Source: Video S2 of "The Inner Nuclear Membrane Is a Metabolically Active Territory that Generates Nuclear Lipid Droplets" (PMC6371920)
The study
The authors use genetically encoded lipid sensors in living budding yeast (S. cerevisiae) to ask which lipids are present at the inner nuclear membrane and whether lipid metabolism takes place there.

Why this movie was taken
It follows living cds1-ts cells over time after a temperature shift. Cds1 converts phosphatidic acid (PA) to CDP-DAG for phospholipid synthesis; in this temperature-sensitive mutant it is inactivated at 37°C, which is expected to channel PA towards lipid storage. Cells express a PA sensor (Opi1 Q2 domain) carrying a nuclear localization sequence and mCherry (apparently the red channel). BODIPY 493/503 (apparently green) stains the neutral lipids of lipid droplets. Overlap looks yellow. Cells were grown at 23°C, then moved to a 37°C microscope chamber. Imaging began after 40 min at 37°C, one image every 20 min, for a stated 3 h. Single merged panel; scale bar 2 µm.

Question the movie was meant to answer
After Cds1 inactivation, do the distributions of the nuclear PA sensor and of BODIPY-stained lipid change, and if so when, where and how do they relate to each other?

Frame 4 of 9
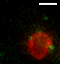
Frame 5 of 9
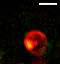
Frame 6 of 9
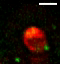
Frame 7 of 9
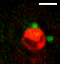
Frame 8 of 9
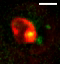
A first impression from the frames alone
PA-sensor-rich bodies at the nuclear edge without detectable neutral lipid. Seen: compact bodies up to roughly 0.7 µm across are about as rich in sensor as the lipid-filled mass but show almost no BODIPY. In frame 7 the body lacks BODIPY while the neighbouring, similarly sensor-rich cap carries some, so the difference is not simple bleed-through. Established: the imported Q2 domain binds PA on membranes or droplet monolayers facing the nucleoplasm. Inference: PA-rich inner membrane may fold, stack or form immature droplets before or without triacylglycerol filling, which would make PA accumulation and storage two separable outcomes of Cds1 loss. The Q2 sensor, an amphipathic lipid binder, might itself cluster or bend membrane.

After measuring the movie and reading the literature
Lipid-sensor patches at nuclear edge lacking stored fat
In one filmed yeast cell pushed to store fat in its nucleus, two patches of the nuclear edge collected the phosphatidic-acid sensor without detectable fat; in the second filmed cell similar bodies held a little green fat signal, so a separate fat-free kind of body is not established.

The structural claim cannot be tested here: there are no z-stacks, membrane marker or sensor-mutant movie, so what the patches are is inferred. The repeat test in the second cell went against the strict claim.

Switching off Cds1 sends phosphatidic acid (PA) toward storage, and the nuclear PA sensor moves from nucleoplasm to rim and then to bright masses, some with BODIPY-stained fat. The first reader saw sensor-rich bodies without fat.

Two of three named sites hold up, both in one cell. In frame 7 a body about 0.8 µm long has red 238 but green 7.7, equal to nucleoplasm (7.3 +/- 4.2), while the cap has green 42-69. In frame 8 a patch opposite the droplet has red 218 and green 9.8 against 13.2 +/- 7.2, but is no brighter than another rim arc of that nucleus. BODIPY is visible under brighter red in droplet cores (156-183), so its absence is meaningful in that plane. The frame 5 lobe is a droplet's shoulder. Equal sensor richness is not supported, since the droplets are clipped.

In Video S1, 0 of 5 tested bodies are BODIPY-negative; all carry dim green (25-48, z 4.4-11.8), which could be dye or bleed from clipped red. Nor do PA bodies clearly come first: the first compact mass has green 156 in this movie and 65 in Video S1.

The most economical reading is PA-rich inner nuclear membrane, thickened, folded or obliquely cut. Two of the paper's stills show BODIPY-negative sensor crescents or masses beside droplets, in ino2Δ and oleate-fed cells, and its micrographs show inner-membrane evaginations in ino2Δ and ino4Δ, suggested as possible droplet intermediates. An out-of-plane or tiny droplet core is a strong rival. Sensor-driven clustering is less likely, as the PA-binding mutant stays nucleoplasmic while a droplet is present, but its effect on membrane shape is untested.

The paper counted only structures positive for both markers, so such patches went uncounted. It does report inner-membrane PA enrichment without droplets and links high PA to either envelope proliferation or droplets. Later work says the sensor marks the membrane first, then droplets; PA puncta beside droplets are known without seipin; human inner-membrane patches form without droplets. What is left as new is small: two BODIPY-negative sensor patches coexisting with a droplet in one of two cds1-ts cells. Unclipped two-channel z-stacks would settle whether they lack a lipid core.

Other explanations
1) Nuclear droplet whose core is out of the section or too small to stain visibly: 0.33. For: no z-stacks described; nuclei and droplets shift between frames; the bodies in Video S1 all hold some green; small nLDs exist in TEM. Against: the frame 7 body has green at exactly nucleoplasm level, without the blur expected near a bright core.
2) Imaging or display (clipping, compression, movement between channel exposures, dimming of BODIPY by dense mCherry): 0.12. For: clipped red, 2x2 colour blocks, 60x64 px deconvolved frames. Against: BODIPY is visible under brighter red in droplet cores; R 238 with G 8 shows negligible bleed at that unclipped level. Bleed from clipped bodies could produce the dim green of Video S1. Movement between channels and quenching were not tested.
3) Q2 self-clustering or sensor-driven membrane bending: 0.05. For: dense amphipathic probe. Against, indirectly: the Q2 mutant stays nucleoplasmic in cds1-ts at 37°C while a droplet is present (Fig S4B), so enrichment needs PA binding; whether the membrane shape depends on the sensor is untested.

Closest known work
Nearest paper opened: PMC6371920 (source). Same strain, sensor and movies; reports INM sensor enrichment without droplets and suggests INM evaginations as droplet intermediates. Left as new: only that compact BODIPY-negative sensor patches coexist with a droplet in one cds1-ts cell (2 patches).
PMC8480995 (passages opened): same sensor; INM first, then nLDs; evaginations in ino4Δ. Different perturbations; no BODIPY-negative bodies described in the passages read.
PMC4670494 (passages opened): PA puncta on nuclear ER in sei1Δ, overlapping or adjacent to droplets. Needs seipin loss; puncta appear only once droplets form, which goes against PA bodies preceding filling.
PMC12879034 (passages opened): human INM patches form regardless of capacity to make nLDs. Different marker (PML-II) and lipid (DAG).
PMC10495262 (passages opened): only yielded the reference to Thaller et al. 2021, 'Direct binding of ESCRT protein Chm7 to phosphatidic acid-rich membranes at nuclear envelope herniations', which search did not return and which was not opened: a lead only, possibly closer than the above.
PMC11253665, PMC7619396: listed only, not opened.

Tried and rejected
Equal sensor richness of patch and mass: rejected, masses clipped. Frame 5 lobe as a separate body: rejected. Simple red-to-green bleed as cause of the difference: rejected at unclipped intensity. PA bodies preceding BODIPY: came out against in both cells at first appearance. BODIPY-free bodies in Video S1: 0 of 5. The frame 5 disc in a check (row 40, col 35; R 133) missed the lobe and is not used. Frame 9 as a time point: duplicate. Frame 8 has an unexplained flat lower nuclear border at rows 41-42 (mean R 134 to 67), away from the patch. The z values treat overlapping discs as the reference spread, so they are descriptive, not p-values. Tracking of patches: not possible.

